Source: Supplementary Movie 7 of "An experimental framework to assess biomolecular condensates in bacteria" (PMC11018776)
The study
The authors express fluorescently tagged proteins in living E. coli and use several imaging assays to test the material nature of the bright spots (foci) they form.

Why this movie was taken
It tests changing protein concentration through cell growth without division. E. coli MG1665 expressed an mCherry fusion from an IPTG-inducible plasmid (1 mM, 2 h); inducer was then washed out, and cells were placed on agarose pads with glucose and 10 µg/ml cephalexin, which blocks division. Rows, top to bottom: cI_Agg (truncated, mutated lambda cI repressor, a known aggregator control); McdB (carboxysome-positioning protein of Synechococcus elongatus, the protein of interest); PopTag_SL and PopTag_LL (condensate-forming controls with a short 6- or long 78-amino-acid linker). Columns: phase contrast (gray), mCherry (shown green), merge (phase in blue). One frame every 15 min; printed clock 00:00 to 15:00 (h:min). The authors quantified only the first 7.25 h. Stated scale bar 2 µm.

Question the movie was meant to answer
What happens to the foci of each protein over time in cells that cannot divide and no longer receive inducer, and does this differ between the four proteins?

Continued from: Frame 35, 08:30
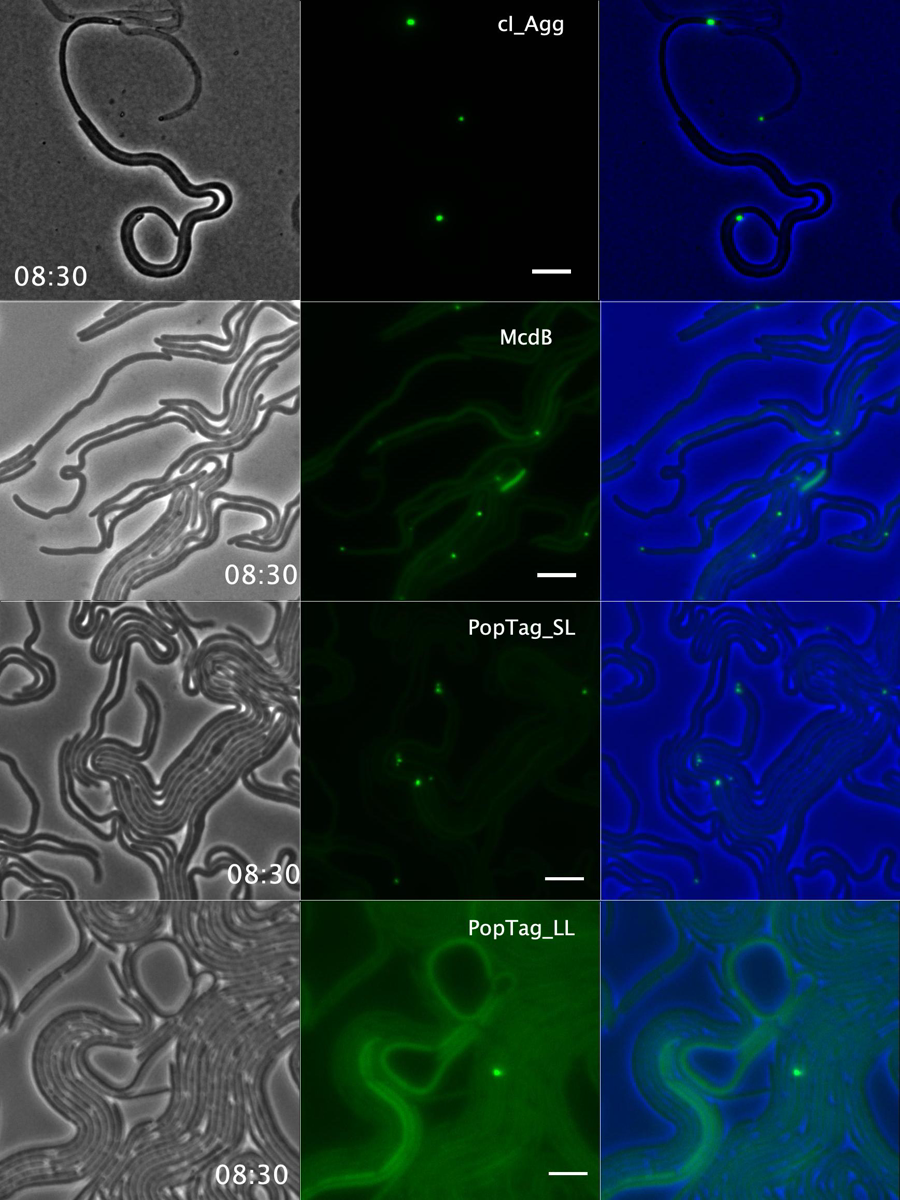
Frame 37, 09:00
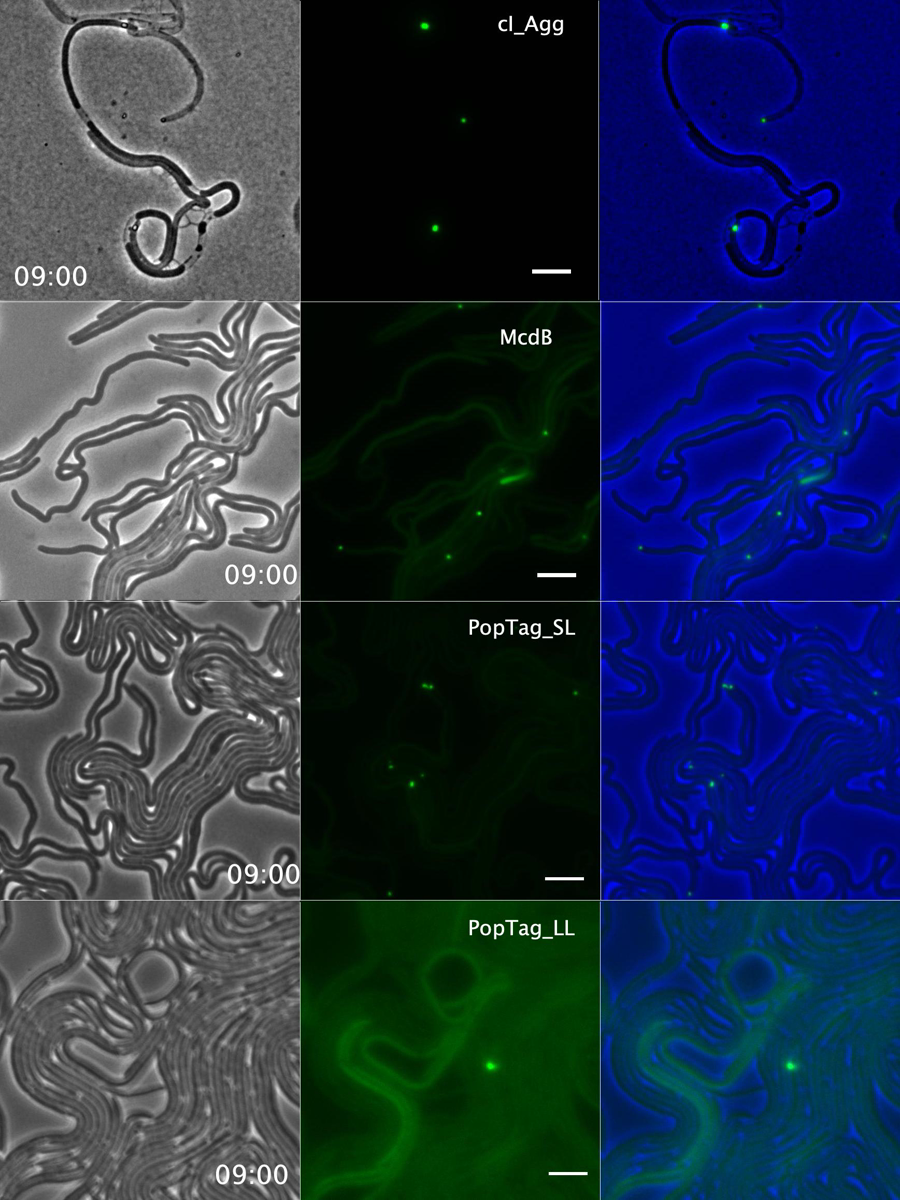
The remaining cI_Agg filaments begin to lose envelope integrity between 08:45 and 09:00, after the upper filament drained at 08:15. The looped pair was continuous and phase-dark, but now has pale, empty stretches, with stringy remnants where part of the loop had been, and a pale gap also opens along its upper arc. This is probably lysis: in E. coli, blocking FtsI with cephalexin leaves division sites with defective wall synthesis that can eventually rupture under turgor. Dark segments remain between the gaps, so some cytoplasm is retained, perhaps in separate compartments or as condensed remnants.

The aggregate in this loop stays compact and bright beside a pale gap. If the cytoplasm around it has drained, its molecules are not readily released even into that dilute environment, which supports a stable aggregate more strongly than growth dilution did.

The PopTag_LL focus persists while the surrounding filaments stay diffuse. McdB's junction focus dims and recovers within 30 minutes, probably through focus changes. PopTag_SL foci also persist, rearranging as the filaments carrying them shift.

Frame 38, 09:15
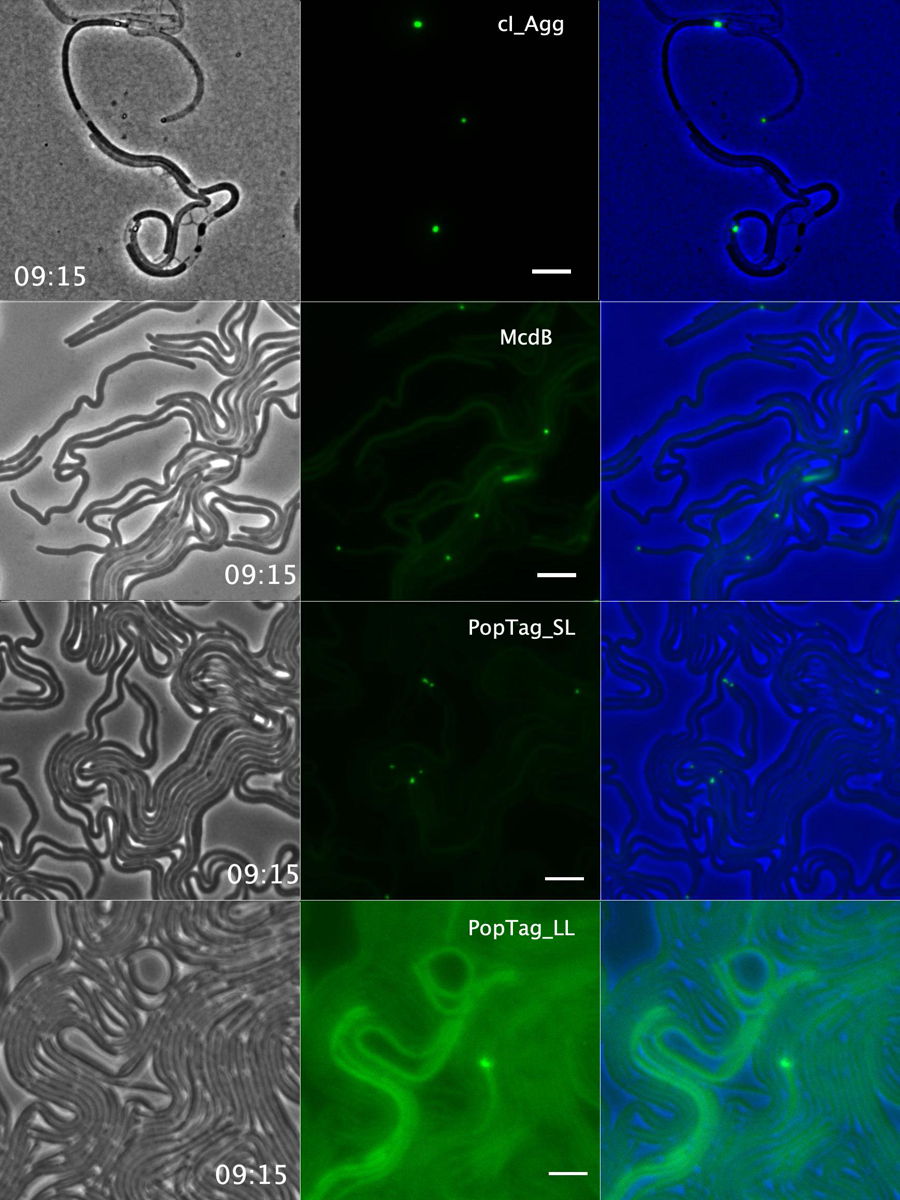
The late PopTag_LL focus now appears to release protein into its own cell. At 09:00 it stood alone, but by 09:15 a bright, diffuse streak runs from it along one filament, placing the focus at or near that filament's pole. The focus also stands out less from its surroundings. A polar condensate starting to dissolve would look like this, much as the first PopTag_LL foci did in the opening hour, and it argues against a stable aggregate. Background and neighbouring filaments brighten too, so some of this is display scaling. But the original bright filament was already clear at 09:00 when the streak was not, so scaling alone is a poor explanation; the filament sliding into focus remains possible. What triggers release now is unclear, as 15 minutes of growth would dilute the pool little.

The cI_Agg foci stay compact beside the lysed loop, whose damage has not visibly spread. McdB and PopTag_SL foci persist with little change.

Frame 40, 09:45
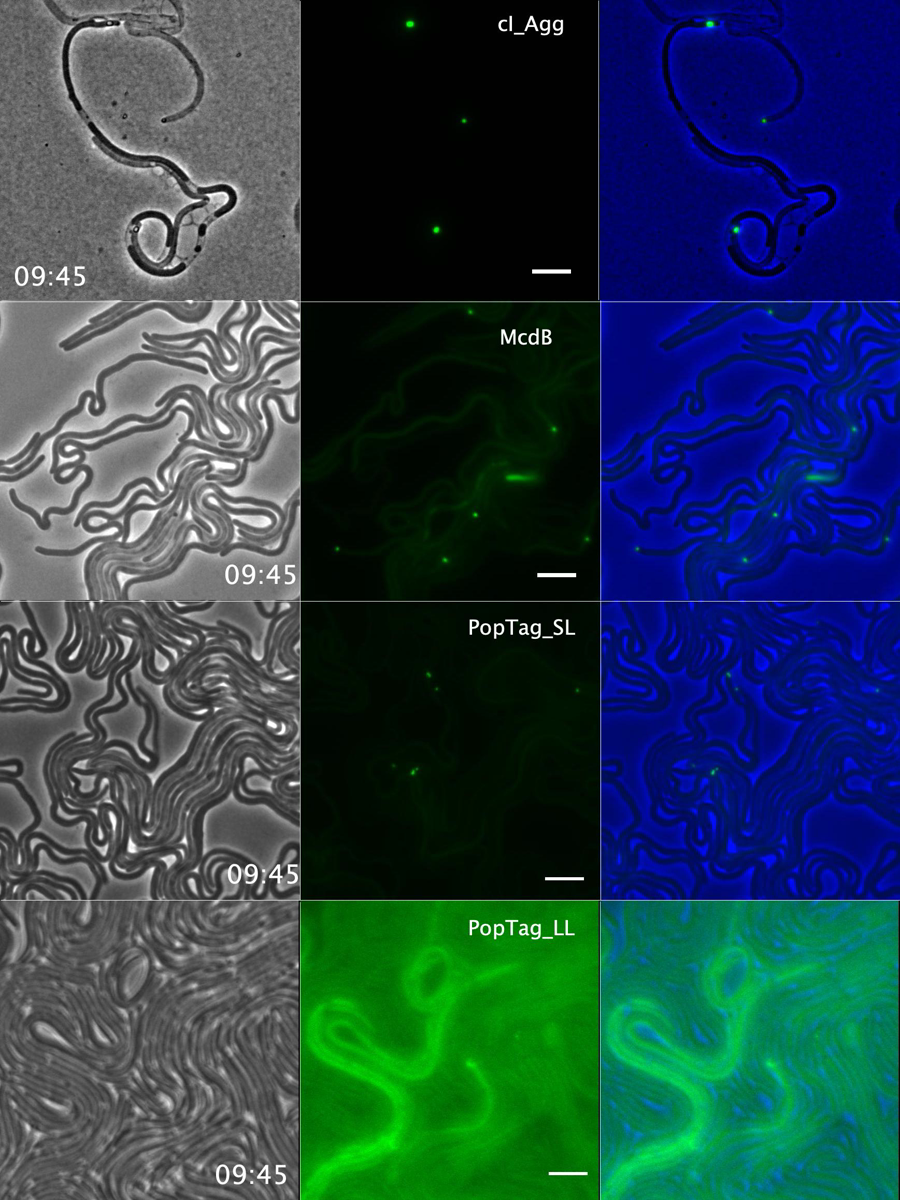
The late PopTag_LL condensate largely dissolves into its own filament. Its polar focus shrinks to a faint tip by 09:45, while the diffuse signal beside it brightens and extends further along the cell, supporting release of protein into a mobile pool. Brighter background and blurrier phase contrast mean focus drift could exaggerate this, but the persistent tip and growing streak fit dissolution better than loss of focus alone. Specks near the folded filament at 09:30 do not last.

The PopTag_LL ring is squeezed into an oval as its surroundings fill with filaments, so growth is now under strong crowding.

PopTag_SL foci persist, though dimmer. The polar pair moves apart faster than growth of the stretch between them would explain, because the foci sit at the poles of two cells sliding past each other.

Most McdB foci also persist, but the one beside the short cell is lost by 09:45 while an adjoining filament shows a brighter, patchy soluble signal. Release of that focus into its own filament would look like this; the filament rising into focus is equally possible. The cI_Agg filaments barely elongate, so their unchanged foci add little further test of dilution.

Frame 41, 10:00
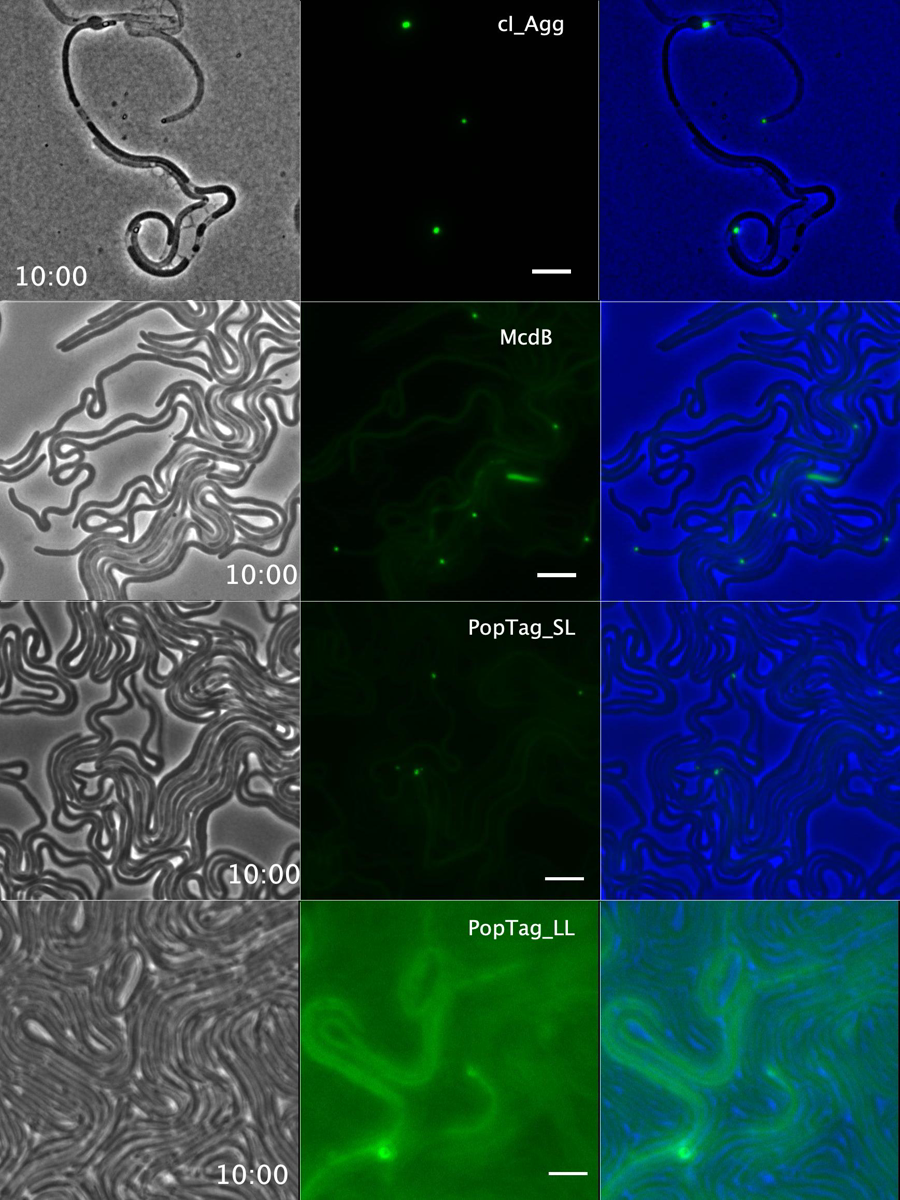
A bright spot now appears in the originally diffuse PopTag_LL filament or bundle, where it makes a sharp kink. Recondensation is possible, but would require a local rise in concentration or reduced solubility. I favour buckling out of plane: the packed sheet leaves little lateral room, and a filament tilted upright would project its soluble protein as a bright, slightly hollow spot. The neighbouring oval is squeezed to a slit, supporting strong compression. The wider dimming and blur probably reflect rescaling and focus rather than protein loss. The separate late condensate still shows as a faint polar tip and diffuse streak.

In PopTag_SL, one focus of the polar pair disappears while the outer one remains. Cytoplasm becomes slightly more visible in many filaments, so rescaling or focus is as plausible as release; fusion is unlikely because the two foci belong to separate cells.

A dark bulge swells from the cI_Agg filament's upper arc, next to its aggregate, where pale stretches had already opened. Bulging of this kind precedes lysis in cephalexin-treated E. coli (PMC7082316), so the wall there is probably failing. The aggregates themselves remain compact. McdB foci also persist, and its short cell still has a bright, diffuse cytoplasm.

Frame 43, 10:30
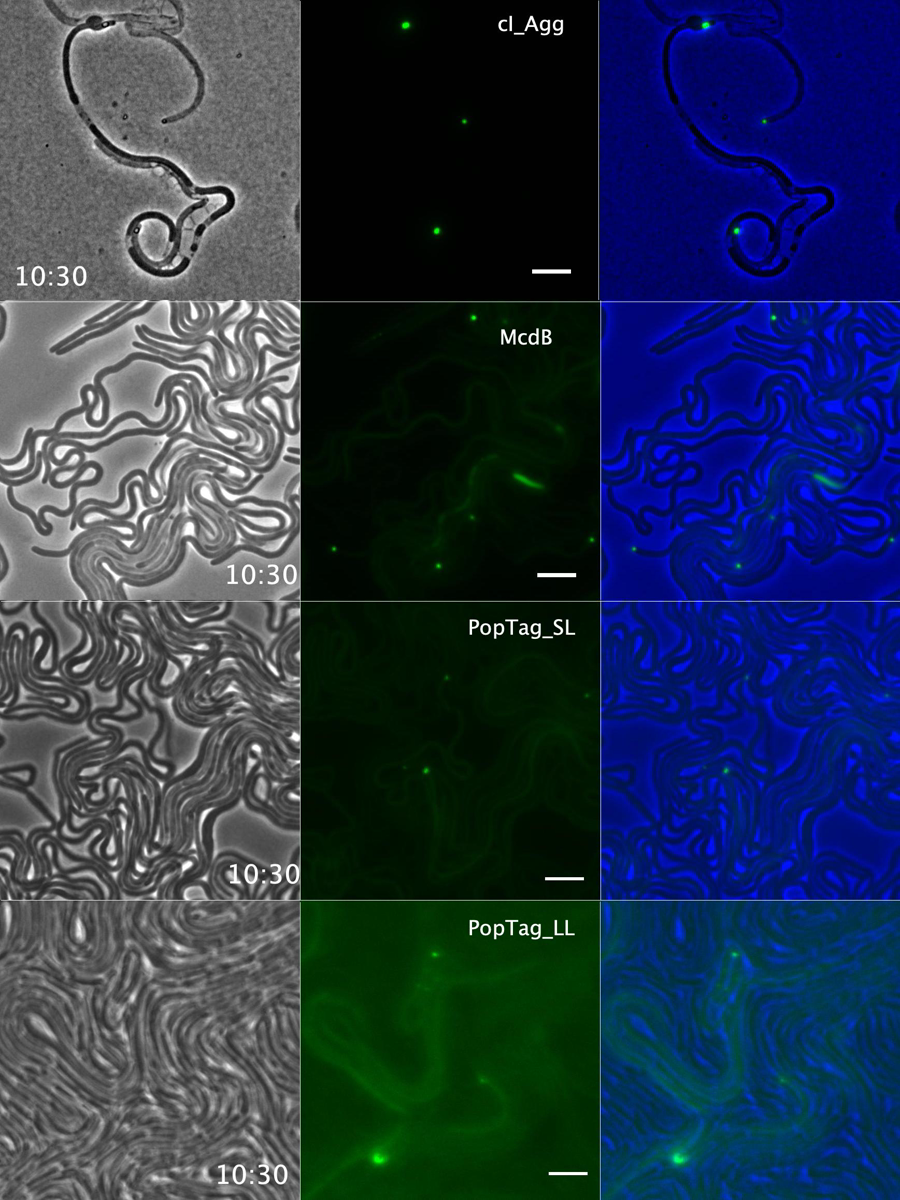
The crowded PopTag_LL sheet gains another compact bright spot. The oval has already collapsed by 10:15, and at 10:30 the spot stands at its tight upper bend while the adjoining filament stays diffuse. Following a collapse, at a bend, it resembles the earlier kink and probably marks another filament pushed upright, stacking soluble protein along the optical axis. This spot is smaller and sharper, however, so local recondensation remains possible. The late condensate's faint tip and streak persist, although dimming of the whole field hides any further release.

McdB foci change unevenly: the junction focus and one in the upper bundle weaken, while the focus at the upper edge brightens. The patchy, bright filament that emerged beside the short cell around 09:30 persists, with dim gaps along it; nucleoids excluding the protein or an uneven path through the focal plane could both cause that. Neighbouring growth appears to turn and slightly bend the bright short cell.

PopTag_SL keeps its main focus as a faint companion fades. The cI_Agg filaments barely change, apart from the bulge that remains beside one aggregate, so their stable foci now face little growth dilution.

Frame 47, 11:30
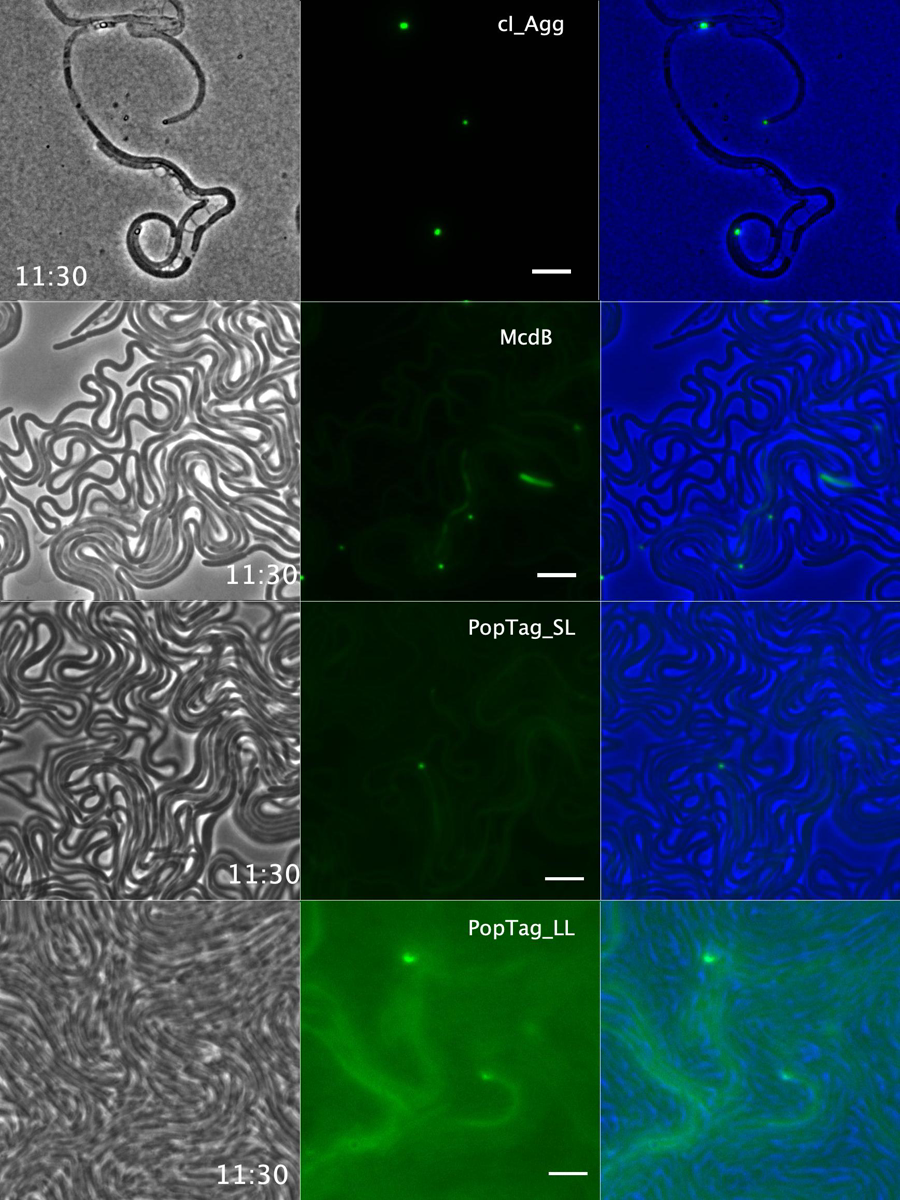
Another cI_Agg filament probably loses its cytoplasm. Its long upper arc turns from dark to pale by 10:45, and the bulge beside its aggregate bursts in the same step, leaving bright granules, as in a lysed cell. The aggregate stays compact and bright, so it again appears not to need a concentrated surrounding pool.

PopTag_LL spots come and go. The large kink spot collapses between 10:45 and 11:00 into a faint hollow ring that has almost gone by 11:30, leaving diffuse filaments, so it was no stable aggregate. The upper spot instead grows broader and brighter over the hour, resembling that kink; I still favour a filament tilting upright, although rising background contributes and recondensation remains possible.

PopTag_SL's two weaker foci fade steadily until lost while the main one persists. Slow dissolution fits, but defocus or bleaching could contribute.

McdB filaments keep elongating, buckling tightly and filling the gaps. One lower focus fades and the junction focus persists faintly; the upper focus is carried out of view, not dissolved.

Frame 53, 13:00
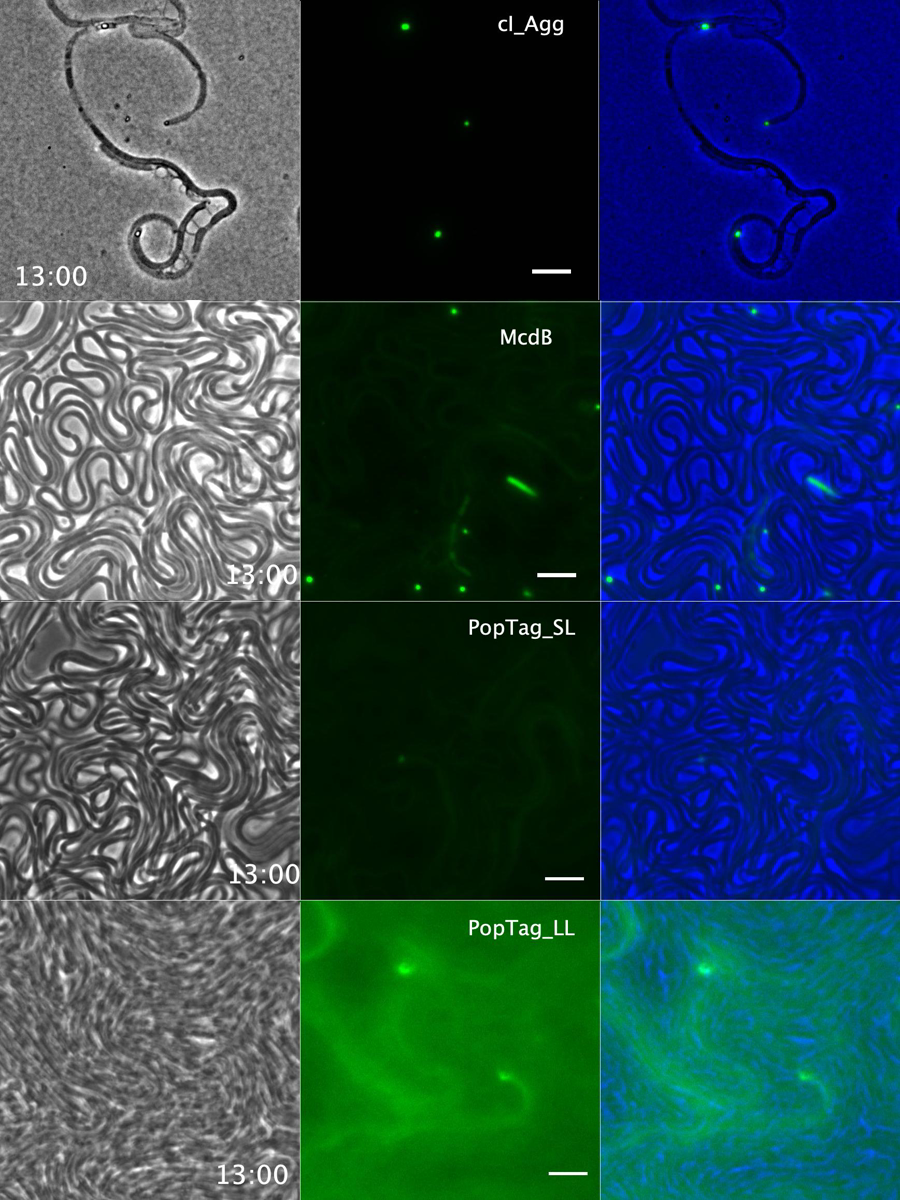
The last strong PopTag_SL focus now fades steadily and is weak by 13:00. Its own filament stays faintly visible, so the focus loses ground even against its surrounding cytoplasm, as expected if dilution finally drains a slow-releasing condensate. Defocus or bleaching could add to the loss.

McdB filaments keep elongating, fill the remaining open area, and carry bright foci in from outside the field. Those foci have no history here: they may have survived 13 hours of growth, in cells that began with more protein or grew less, or they may have formed late. The junction focus brightens again as its filament shifts, and by 13:00 it is about to leave the field, so its earlier weakening was not dissolution.

The cI_Agg foci stay compact while the lower loop turns paler and thinner, suggesting further loss of cytoplasm.

PopTag_LL's broad diffuse band sinks into rising background, probably as crowded cells overlap in layers. Its upper spot has now lasted about 2.5 hours, longer than the kink spot, so a local condensate is as plausible as a tilted filament. The late focus's polar tip also persists, so its dissolution has stalled.

